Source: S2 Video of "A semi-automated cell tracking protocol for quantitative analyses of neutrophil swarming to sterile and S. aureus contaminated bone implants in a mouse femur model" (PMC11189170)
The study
The authors image bone marrow inside the femur of live, anaesthetised mice through an implanted GRIN-lens system, next to a titanium pin placed through the bone, and develop a Fiji protocol (Trainable Weka Segmentation plus TrackMate) to track neutrophils.

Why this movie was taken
It is one of a set filmed at 2, 4 and 6 hours after implantation; this is 4 hours. Left: sterile pin; right: pin contaminated with USA300 MRSA. Both are Catchup mice, whose neutrophils express tdTomato (red); bacteria are not shown as a separate colour. Two-photon stacks (about 424 × 424 × 60 µm) are shown as maximum projections, drift-corrected, one every 30 s for 30 min. Circles mark tracked cells and lines their tracks; the paper does not explain the track colours. Cells with net displacement below 16 µm were left untracked by design. Scale bar 100 µm.

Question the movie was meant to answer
How do neutrophils move near a sterile and a contaminated pin at this time, and does their movement differ between the two?

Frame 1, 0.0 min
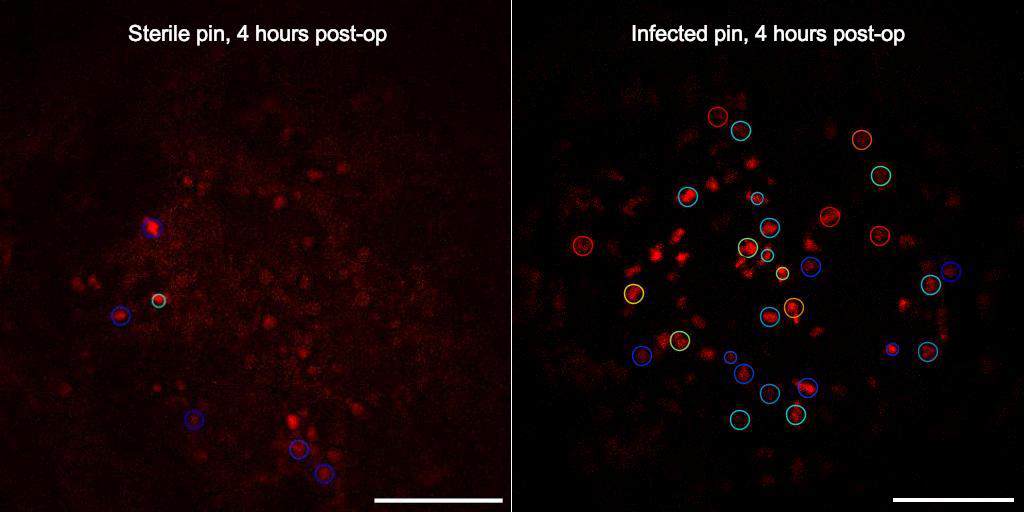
Bone marrow makes and stores neutrophils. In healthy marrow, CXCL12 from stromal cells holds mature neutrophils in place through CXCR4, and inflammatory signals such as G-CSF and CXCR2 chemokines loosen that hold. Catchup mice express tdTomato from the Ly6G locus, so each bright body here is a fairly mature neutrophil, while precursors, stroma, vessels and bacteria go unseen. A pin through the femur tears marrow and bone, releasing damage signals. MRSA adds formyl peptides, lipoproteins and toxins, and in other tissues neutrophils relay such cues with LTB4, recruiting one another into swarms. The experiment asks whether, four hours on, infection changes how these cells move.

Neutrophils already populate both marrows. Beside the sterile pin they are mostly scattered, dim and rounded, and only six are circled. Beside the contaminated pin many are brighter, some are elongated, and small groups sit close together near the centre, though nothing yet shows these are swarms. About 29 cells are circled there; since tracking excluded cells displaced less than 16 µm, this hints at a larger motile fraction. A still frame cannot show movement, however, and the hazier sterile view, with weaker contrast, could also make cells harder to track.

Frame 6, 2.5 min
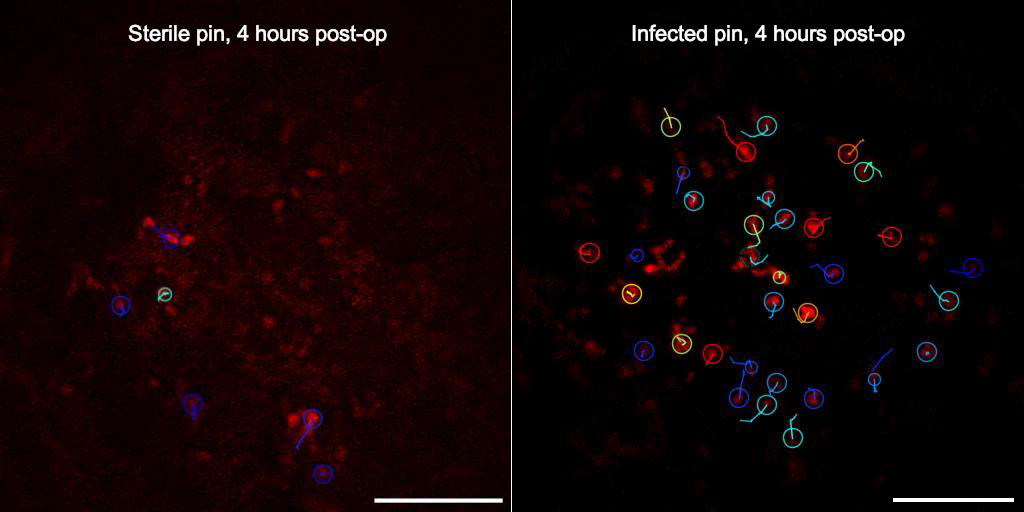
Neutrophils beside the contaminated pin are crawling actively, but not yet toward a shared target. One in the upper part of the field travels about 35 µm inward in 2.5 min, roughly 15 µm/min. Others turn, pause or barely leave their starting points, and some near the edge head outward. Such speed and turning fit amoeboid crawling, in which actin pushes the front and myosin contracts the rear. The scattered headings argue against one dominant gradient across this volume; competing local cues or random search are more likely. Left of centre, bright untracked cells change shape and draw into a touching, branched group, possibly early clustering, though the projection can make cells at different depths seem to touch.

Beside the sterile pin most neutrophils stay put, but at least two move. One low in the field covers nearly 30 µm, mostly in the last minute or so. Another leaves a cell it was touching on the upper left flank, travels about 18 µm by 2.0 min, then stops as a further bright body comes into view beside it. So injury without added bacteria still leaves some cells fast; the contrast so far is in how many move, not clearly in how fast.

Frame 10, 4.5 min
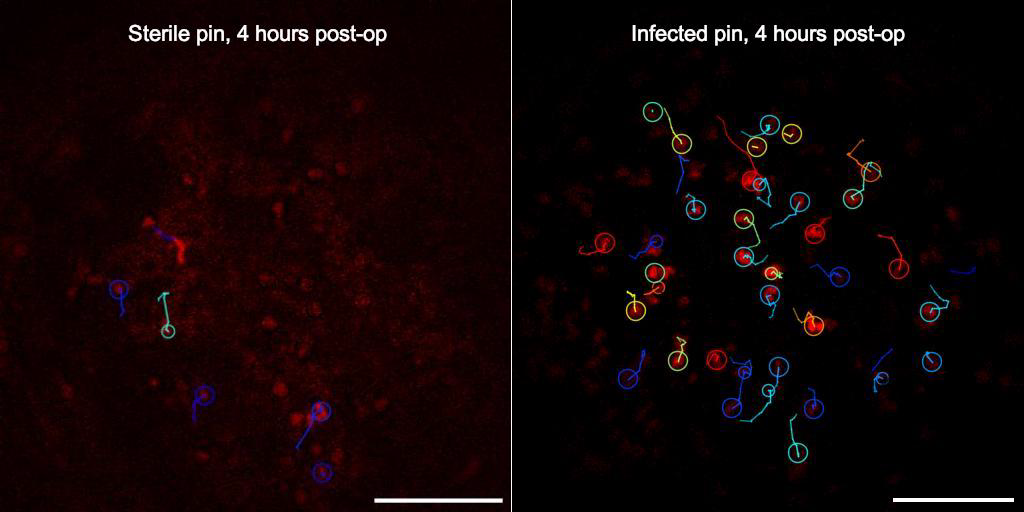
Beside the contaminated pin, neutrophils meet and regroup locally without joining one common stream. The left-of-centre group draws from a branched outline into a compact clump by about 3.5 min. A neighbour below moves roughly 12 µm toward it in the last minute, but by 4.5 min the bright patch is smaller and more broken up. That looks more like transient contact than a growing swarm; cells may have separated or shifted in depth.

The persistent upper cell continues inward at about 12 µm/min and ends overlapping a smaller neighbour that climbed toward it. Short-range signals such as LTB4 could cause such meetings, but so could chance encounters among crowded cells. Others turn or head outward.

Beside the sterile pin, one dim neutrophil covers nearly 30 µm, mostly between 3.0 and 3.5 min: a burst of crawling or a tracking mislink. Nearby, the cell that left its neighbour earlier now presses against the bright body beside it; by 3.5 min the two form one branched shape that then bends and lengthens, and the tracking circle disappears. Their contact, rather than a single stretched cell, probably explains the shape.

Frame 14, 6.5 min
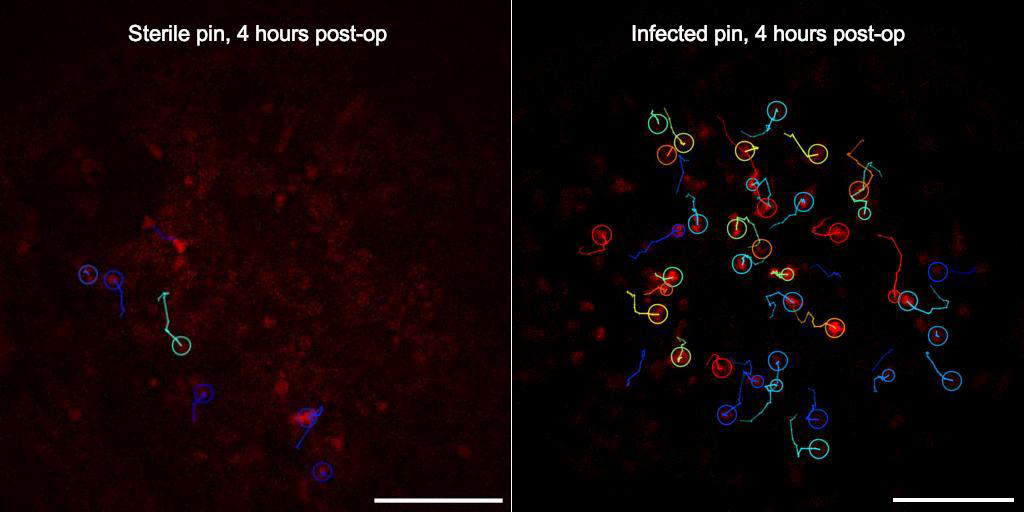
Beside the contaminated pin, the neutrophils keep searching actively, and their meetings still do not become lasting clusters. The upper cell passes the smaller neighbour it overlapped, advances about 24 µm by 6.0 min, then nearly stops. That weakens mutual attraction as the explanation for their meeting. On the right, two others end close together, so local encounters continue. Several left and central cells travel 15 to 20 µm in a similar direction, but nearby cells barely move or head elsewhere. This is not simple tissue drift; a shared local cue or permissive path is possible, though brief chance alignment fits too.

Beside the sterile pin, one neutrophil pauses until about 5.5 min, then turns and covers some 16 µm. Another backs toward a bright neighbour. The bent, elongated body bunches up at 5.5 min, stretches again, and by 6.5 min is divided by a gap into two, as expected if two neutrophils in contact are parting. Stop-and-go crawling and brief contacts therefore occur without added bacteria; the clearer difference remains how many neutrophils are moving.

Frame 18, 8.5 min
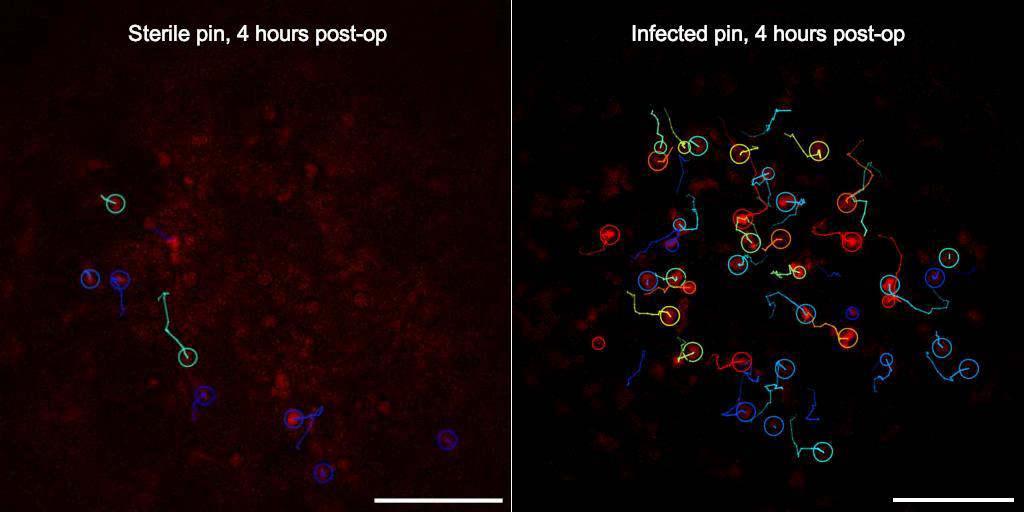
Beside the contaminated pin, the neutrophils still crawl in a stop-and-go way, and one meeting now lasts. The upper cell only paused: it turns sideways, covers about 20 µm, mostly by 7.5 min, then slows next to another neutrophil. On the right, the pair overlaps around 7.0 to 7.5 min and is still touching at 8.5 min, although one cell has slid past the other. That could be adhesion or a shared short-range cue, but two cells are not a swarm.

Several left and central cells keep the heading they shared earlier, and two advance in file along nearly the same route, 14 to 16 µm each. This persistence makes pure chance less likely, and a local cue or an easy path through the marrow more so. Upper and right-hand cells move the opposite way, so no common target is evident.

Beside the sterile pin, a newly tracked neutrophil covers about 12 µm in a minute while most others barely move. About eight cells are circled there against nearly forty, so the difference still lies mainly in how many move.

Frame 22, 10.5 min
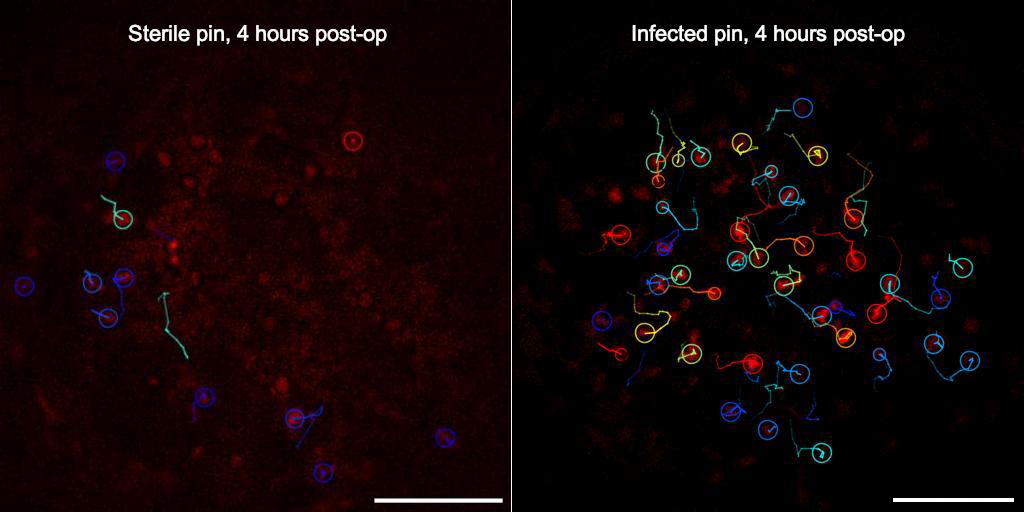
Beside the contaminated pin, the neutrophils' contacts prove temporary and headings change, so the marrow still looks like a field of searching cells rather than a swarm. The right-hand pair separates: one cell stays put while the other crawls about 14 µm away, so their contact, though longer than the others, was also transient. Among the cells that shared a heading, one keeps it for over 20 µm, while a neighbour turns back and covers about 25 µm. That weakens the case for one steady gradient across this group; a local cue or path remains possible.

The two cells moving in file draw closer because the leader stalls while the follower advances about 13 µm, and a dim third cell comes in beside them. This may be a new gathering point, or simply crowding behind a stopped cell.

Beside the sterile pin, two neutrophils creep 13 to 14 µm while most barely move. The earlier fast cell loses its track, yet eleven cells are now circled, slightly narrowing the contrast with about forty.

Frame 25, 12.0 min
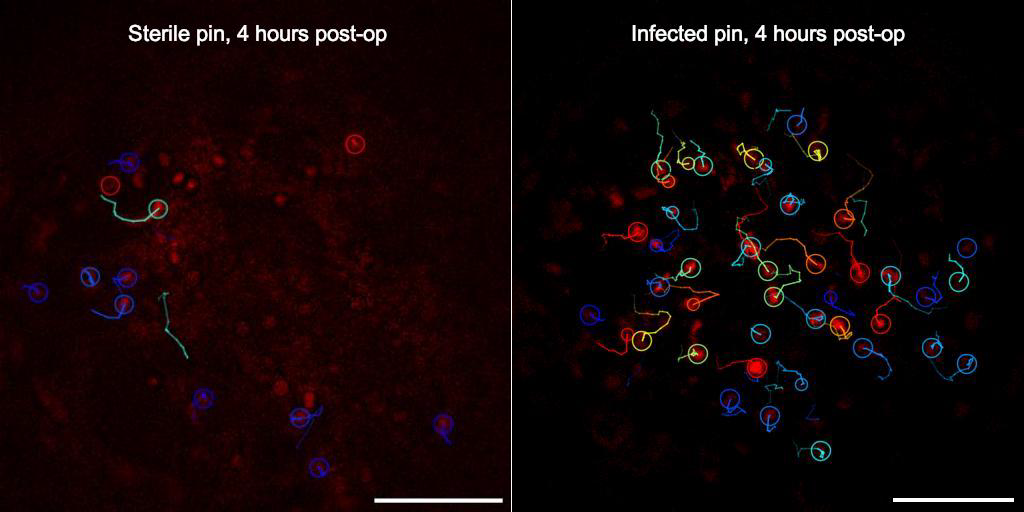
Beside the sterile pin, several neighbouring neutrophils become mobile without added bacteria. One accelerates over about 29 µm in 1.5 min, close to 20 µm/min, as fast as the quickest cells beside the contaminated pin. Three others on the same flank move 10 to 17 µm in a broadly similar direction, while two cells among them hardly shift, so tissue drift is unlikely. A local damage cue or an easy path could explain this. By 12.0 min two bright bodies have appeared just ahead of the accelerating cell, so it may be heading for a local focus. The contrast remains in how many move: twelve cells are circled against about forty.

Beside the contaminated pin, the possible gathering point fails to build. The leader backs toward its nearly stationary follower, but the dim third cell moves off. Near the centre, one neutrophil jumps about 12 µm by 11.0 min onto a brighter neighbour; then one bright body and one track remain, so this is contact, overlap in depth or a track swap. Other central cells advance 13 to 18 µm the opposite way, and one on the left reverses for about 20 µm, which still fits local search better than swarming.

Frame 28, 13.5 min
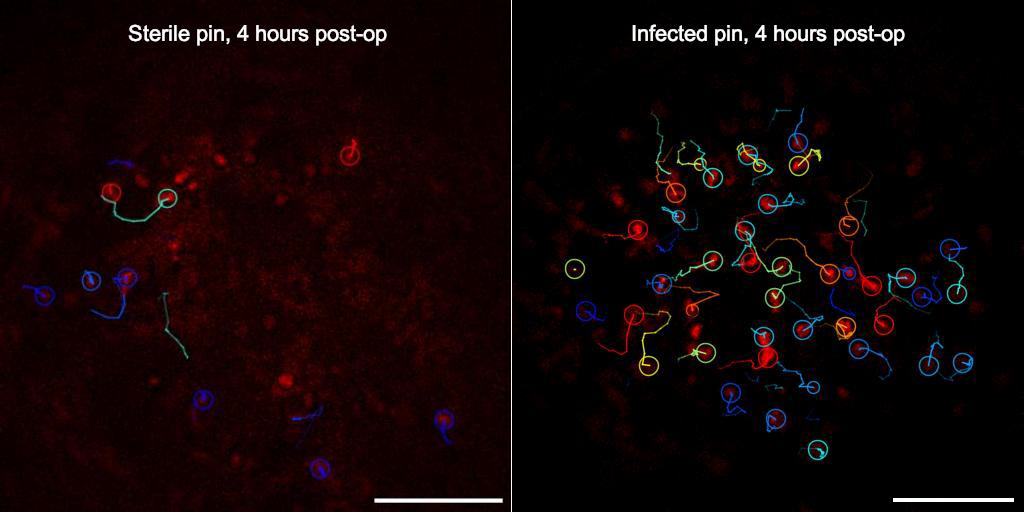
Beside the contaminated pin, neutrophil contacts keep breaking apart, so searching still describes the behaviour better than swarming. The central pair that seemed to merge separates by 12.5 min into two cells, ending about 27 µm apart. My earlier track-merging doubt is therefore largely settled: two cells touched or overlapped, though their identities could have swapped. Two left-hand neighbours also part, moving about 18 and 21 µm in opposite directions.

A bright, rounded neutrophil low in the field polarises: it stretches toward a neighbour by 13.0 min, then its body shortens and ends closer to that cell. Actin protrusion followed by myosin-driven rear contraction would produce this sequence. Several upper cells travel 12 to 20 µm inward, perhaps sharing a cue, but others move sideways or outward.

Beside the sterile pin, the recent sprinter slows to about 8 µm/min, while one neighbour covers some 20 µm, mostly in one 30 s step, and reaches another cell: contact or a mislink.

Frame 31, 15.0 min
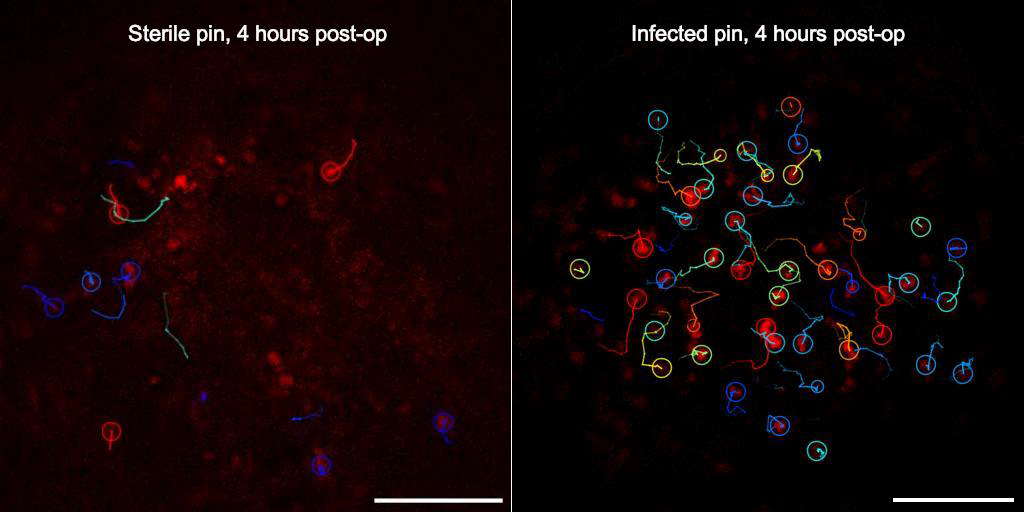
Beside the contaminated pin, the neutrophils keep meeting at short range, but still in separate pairs. Two upper-left cells close from about 33 to 12 µm apart, each travelling 12 to 13 µm, so their outlines meet. Both move, so a shared cue or mutual signalling is possible, but earlier meetings dissolved. Lower in the field, the cell that polarised toward its neighbour reaches it: the two form one compact bright body by 14.5 min, then begin to separate with their tracks on exchanged sides. They may have slid past each other or swapped identities. On the right, one track jumps onto a neighbour whose own track vanishes, probably a mislink. Others head in different directions, so no common target emerges.

Beside the sterile pin, the former sprinter stalls next to bright neighbours and its track ends, while another neutrophil covers about 20 µm in two bursts and a newly tracked one about 12 µm in a minute. Only eight are circled there, against about forty, restoring much of the contrast.

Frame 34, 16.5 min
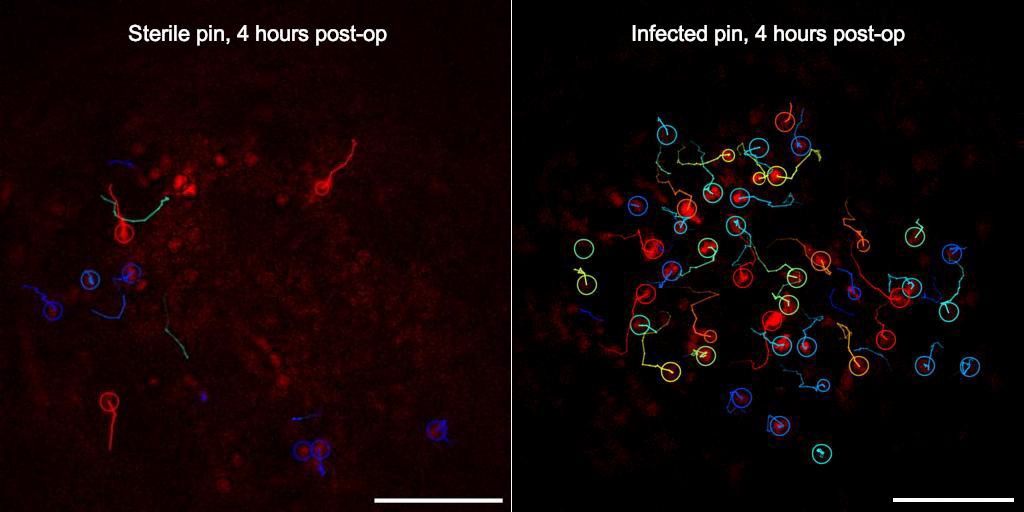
Beside the sterile pin, a few neutrophils now show sustained rather than brief migration, so persistent crawling does not need added bacteria. One low in the field speeds up steadily and covers about 24 µm, reaching nearly 20 µm/min in the last minute. In unstimulated tibial marrow only about 30% of neutrophils moved, at about 1.5 µm/min (PMC7683517), so the pin injury has probably mobilised this cell. Two upper cells keep their headings for about 15 µm each. The lower cell travels opposite to the upper ones, which argues against both drift and a single common gradient. The bright group where the sprinter stalled enlarges by nearly half, from one large and one small body to two large touching ones. A cell may have joined from another depth, though none is tracked arriving.

Beside the contaminated pin, contacts still turn over. The upper-left pair parts again to about 25 µm and the lower pair to 23 µm, while a right-hand cell closes from about 24 to 13 µm of its neighbour, and two upper cells also draw nearer. Many cells share a small shift of a few micrometres, perhaps residual tissue motion, but individual moves of 13 to 17 µm in differing directions exceed it. With about forty circled against nine, the two fields still differ chiefly in the number moving.

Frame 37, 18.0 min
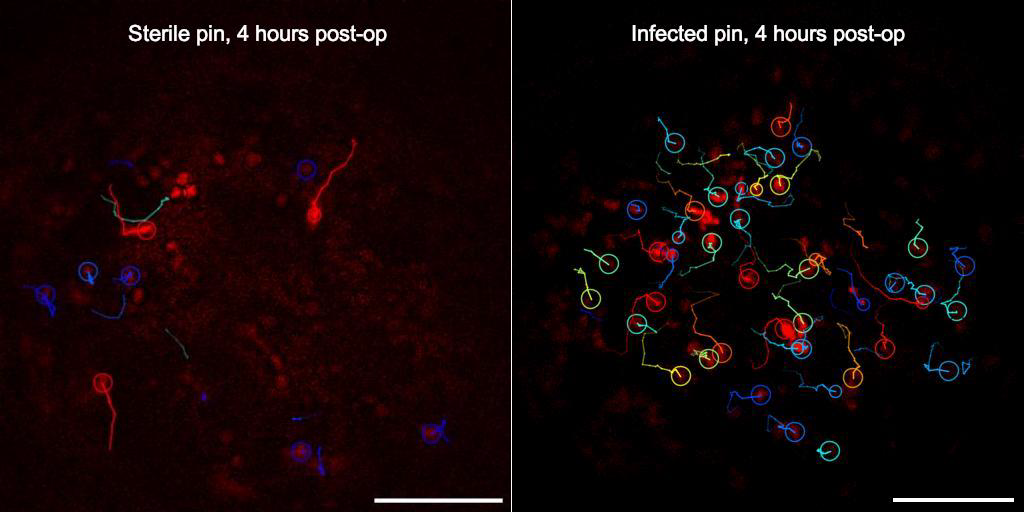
Beside the contaminated pin, neutrophils form the tightest local gathering so far, just below the centre. Two neighbours about 20 µm apart come together, with tracks nearly coinciding by 18.0 min, while another travels roughly 19 µm to the edge of the bright body, which spreads and elongates. The earlier lower pair is therefore meeting again with company. Four or so cells converging fits a short-range cue such as LTB4, perhaps an incipient cluster, but overlap in depth or crowding remains possible, and cells farther away do not head there. Elsewhere pairs close to about 10 µm, and the right-hand cell reaches its neighbour before its track ends, so contact and mislinking cannot be separated.

Beside the sterile pin, persistent crawling continues: one upper neutrophil advances about 23 µm, fastest in the first 30 s, and looks polarised. Another turns sideways and stretches, covering about 18 µm. The bright group gains a third distinct body at 17.0 min, about 9 µm from where the sprinter's track ended, and three rounded cells then stay in contact to 18.0 min. The newcomer may be the sprinter returning to view, a cell from another depth, or two overlapping cells parting; either way, a small cluster is holding together without added bacteria.

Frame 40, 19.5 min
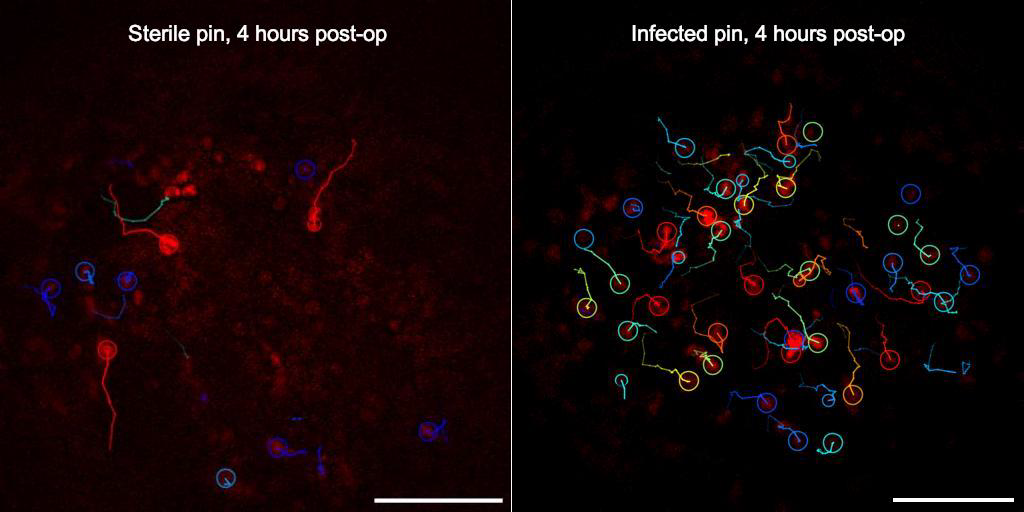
Beside the contaminated pin, the gathering below the centre tightens and then sheds a member, so neutrophil traffic there still looks transient. The bright body spreads, then compacts by 19.0 min, but one neutrophil crosses its edge and continues outward, covering about 20 µm and ending some 20 µm away. Two tracked positions remain on the body, though a lost track and a new one leave its cell number uncertain. A strong LTB4 relay should hold arrivals and draw more in; neither is evident yet. In the upper-left group, two neutrophils close from about 29 to 17 µm, while a neighbour crawls some 17 µm away from its contact, so meeting and parting continue side by side.

Beside the sterile pin, crawling remains stop-and-go yet fast. The lower persistent cell resumes after 18.5 min at over 20 µm/min. The stretched upper cell surges about 15 µm in 30 s, then halts and rounds up, probably as its rear contracts, while the other upper crawler nearly stalls. Ten cells are circled there against about forty.

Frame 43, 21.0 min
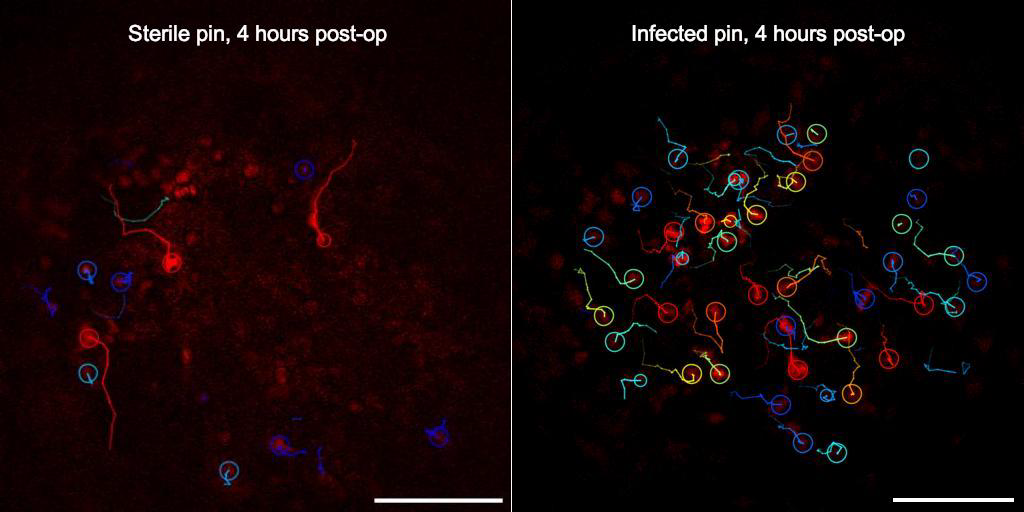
Beside the contaminated pin, the tightest gathering comes apart, so it was a transient encounter rather than the start of a stable swarm. The two neutrophils tracked on the bright body pull from about 10 to 38 µm apart, each moving some 14 µm in opposite directions; the lower one stretches, then compacts. The earlier departing cell travels another 25 µm away. An LTB4 relay strong enough to retain these cells is therefore unlikely, though weak or brief signalling remains possible. Higher up, another pair closes from about 13 µm to near-complete overlap, while one cell crawls steadily at roughly 16 µm/min. Contacts thus keep forming and dissolving.

Beside the sterile pin, the persistent cells still move in bursts. The lower one turns sideways, covers about 10 µm in 30 s, then stops. The upper crawler that had nearly stalled advances its tracked position about 15 µm in the last 30 s, but its body looks drawn out, so this may partly be front extension. Ten cells are circled, against about forty.

